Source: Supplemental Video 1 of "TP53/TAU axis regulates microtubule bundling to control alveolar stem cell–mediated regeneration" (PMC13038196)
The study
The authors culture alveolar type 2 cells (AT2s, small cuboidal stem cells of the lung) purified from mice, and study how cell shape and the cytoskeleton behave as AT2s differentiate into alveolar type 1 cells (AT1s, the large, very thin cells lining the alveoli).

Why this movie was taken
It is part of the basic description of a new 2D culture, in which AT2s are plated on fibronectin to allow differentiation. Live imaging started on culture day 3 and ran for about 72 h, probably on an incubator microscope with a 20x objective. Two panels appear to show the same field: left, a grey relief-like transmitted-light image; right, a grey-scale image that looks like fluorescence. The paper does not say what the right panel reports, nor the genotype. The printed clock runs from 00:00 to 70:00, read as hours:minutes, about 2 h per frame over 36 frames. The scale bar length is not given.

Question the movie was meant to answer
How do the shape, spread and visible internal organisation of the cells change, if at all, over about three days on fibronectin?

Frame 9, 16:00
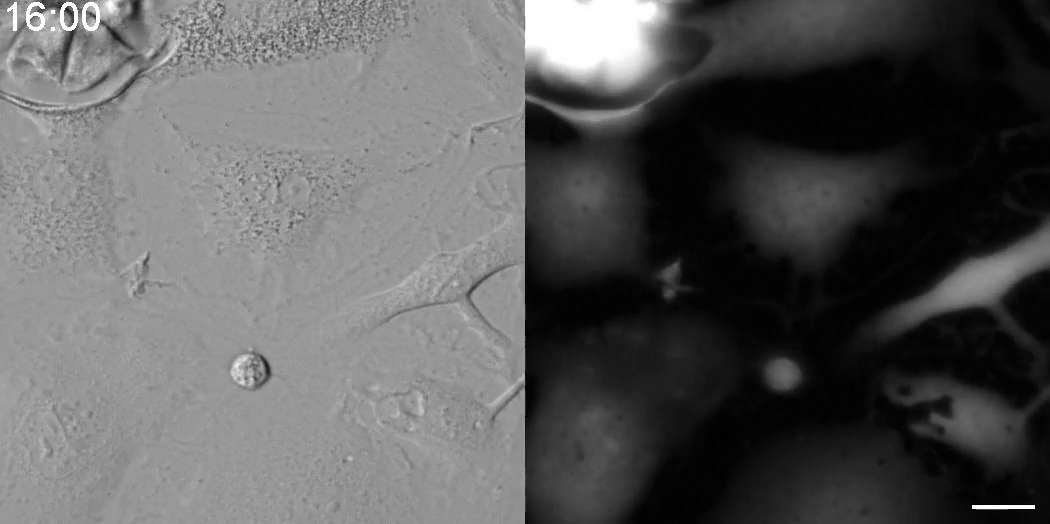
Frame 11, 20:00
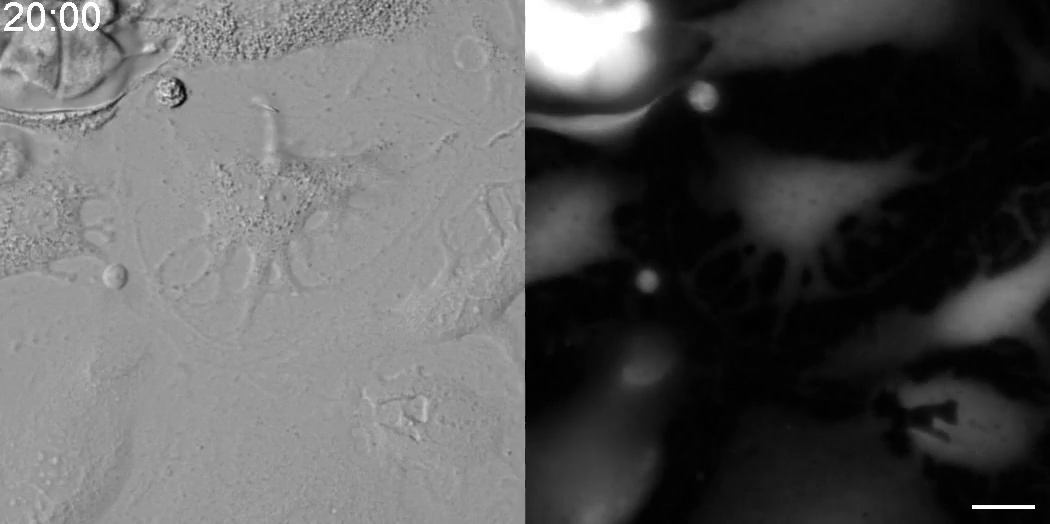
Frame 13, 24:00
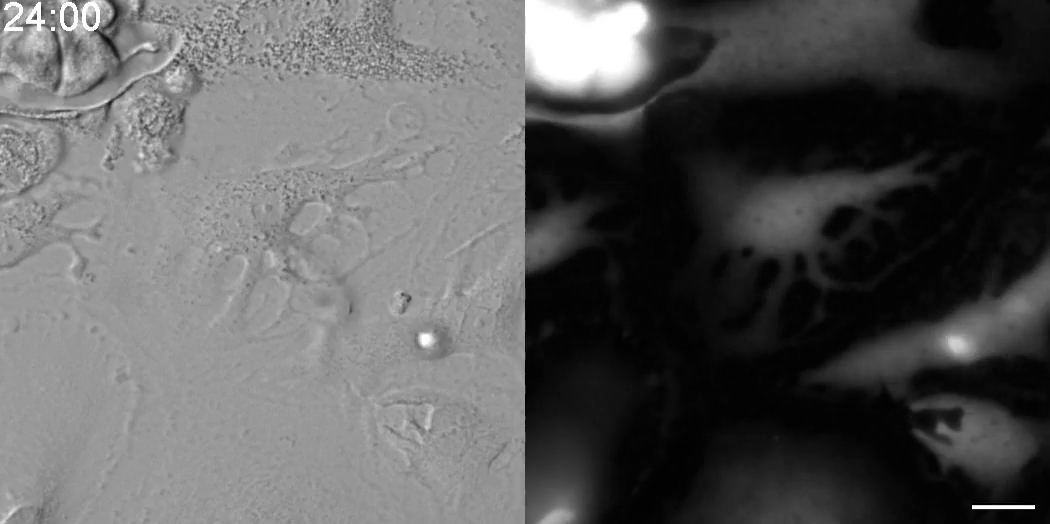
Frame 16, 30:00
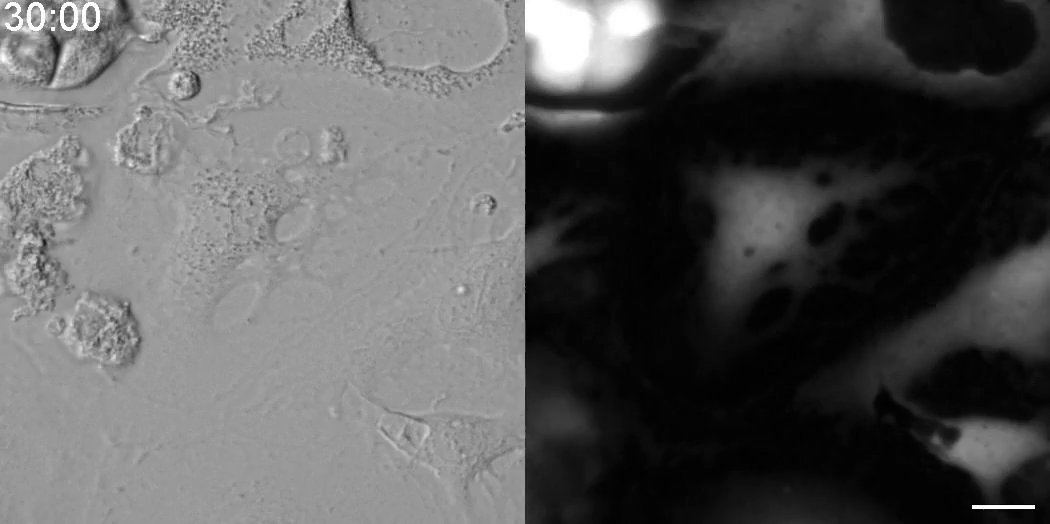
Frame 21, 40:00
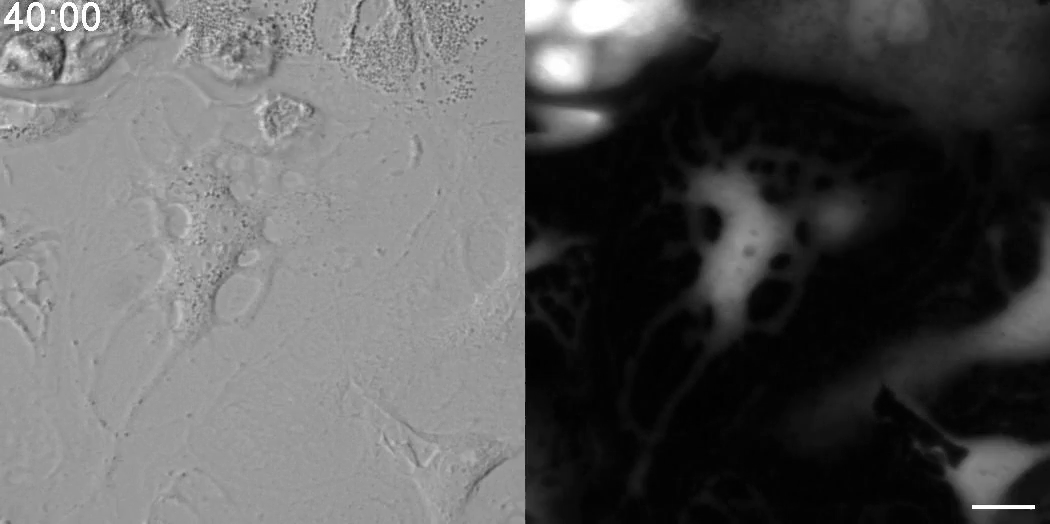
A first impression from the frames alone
One cell converts a continuous granular sheet into a polygonal cytoplasmic lattice around a compact core. Seen: a broad granular sheet (00:00-14:00) passes through an arm-and-window form (20:00-40:00) and ends with a slender core inside a wide mesh of cords meeting mostly at three-way junctions (60:00-70:00). No other cell in view becomes this complete. Established: transcellular tunnels are known in thin endothelium. Inference: this may be an extreme thin-cell state reached during flattening, with cytoplasm sorted into cords and windows that are either true holes or films too thin to register. Stress, phototoxicity or a culture-specific failure to hold a continuous sheet are rival explanations.

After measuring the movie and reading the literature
Flattening lung cell forms a microtubule-bundle lattice
Over about two days one cultured lung cell rearranges its outer cytoplasm into a net of cords around a small core; the source paper already describes and draws this as the bundled-microtubule network of maturing type 1 cells, and fixed sister cells suggest that the gaps are thin film rather than holes.

The first reader saw one cell turn from a broad granular sheet into a compact body inside a polygonal net. The change is real. It shows in the relief image and the fluorescence image alike, and a ridge-based count finds no enclosed windows up to 20:00 and 70 at 70:00. This is one cell in one field.

Its course is less direct than described. Arms and windows appear at 16:00-22:00, mostly disappear by 28:00 as the core spreads again, and return unevenly. The final net builds quickly after 50:00, largely by finer cords appearing between long radial arms, while the core shrinks to about half and the outline grows. Other cells show partial meshes.

What is the net? The paper answers this. It cites this movie for 'arborizing cytoskeletal components' and identifies the network in the same culture as thick microtubule bundles carrying keratin 8 and organelles. Figure 2D draws the sequence seen here: sheet, arms, polygons around a core. Figures 1, 3 and 5 show the net in fixed control cells; knocking out or overexpressing TAU reduces it and thickens cells. That the cords in this movie are those bundles is inferred from matching shape, culture and sequence, since the movie has no tubulin label.

The first reader left open whether the windows are holes. My live test does not settle it. In video 3 all 40 usable windows are brighter than empty background, which haze might explain, and an early count of moving microtubule tips in them proved to be confounded by noise. The corrected test found frame-to-frame events in 10 of 40 windows, strong in 2. The case for film rests on fixed cells: in Figure 3D GFP fills every window in the enlarged view while the outside is black, with single microtubules crossing, and AGER runs over the windows in Figure 1C. Individual holes in the filmed cell are not excluded.

A lattice cell appears in 1 of 4 other movies, the day 14 control; none is seen at day 7 or in the Trp53-deleted movies, with one field each. One Trp53-deleted cell in Figure 5B keeps some thick rings, so loss is not absolute. Stress as the main cause is unlikely because the form is common in control cultures and this cell keeps expanding, though the movie has no unilluminated control.

So the observation is confirmed, the thin-cell reading is supported, the hole reading is not, and the finding is already in the source paper. The leftover is modest: in one cell an early pattern is lost and rebuilt. Testing that needs tubulin imaging of many cells at shorter intervals.

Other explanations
1. True transcellular holes by dewetting of a thin sheet (about 10% as the main form). For: round dark windows early on; no convincing live signal inside most windows of video 3. Against: GFP and AGER continuous over windows and microtubules crossing them in fixed sister cells; endothelial tunnels carry an actomyosin cable, whereas here actin is placed at the cortex and basal side and tubulin with keratin in the cords. Untested in movie 1; individual holes not excluded.

2. Stress, phototoxicity or dying (about 5-10% as contributor). For: debris; no unilluminated control for the movie. Against: the cell expands and adds cords to 70:00; a neighbour is in mitosis near 02:00; the form occurs in fixed cultures, in about 70-80% of labelled control cells in Figure 3E and I (read from the bars).

3. Display, focus or label artefact (under 2%). Both panels show the cords over many frames.

4. Non-epithelial contaminant (about 3%). For: no marker in movie 1. Against: same form in AGER-positive cells and in the AT1-targeted tubulin-EGFP culture.

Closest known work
Nearest: PMC13038196 (source, opened): same culture, movie and lattice, identified as TAU-dependent microtubule bundles, with a staged schematic. Left as new: window counts over time in one cell, and the loss and return of an early pattern.
PMC5490010 (passages read): transendothelial tunnels; openings in a thin cell too, but true holes with an actomyosin cable, induced by toxins.
PMC7038159 (passages read): 3D electron microscopy of human alveolar epithelium; surface enlargements and basal folds, no cord lattice in those passages.
PMC4962469 (search abstract only): tau-mediated microtubule bundles, including in non-neuronal cells; not a lattice in a flat cell.
PMC10897427 (search abstract only): microtubule-based protrusion network between two fly wing epithelia; different geometry.

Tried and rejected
First segmentation missed the visible lattice; replaced by a check. Shift correlation of relief against fluorescence ridges: weak (0.07-0.18) and at 70:00 no better than shifted positions; it fails on a match plain by eye and is not used. Tip rate in video 3 windows: noise rises with brightness; withdrawn as evidence. Repeat with matched noise: mostly negative. Window brightness in movie 1: cannot decide film or hole. Eight literature searches gave nothing closer than the source.

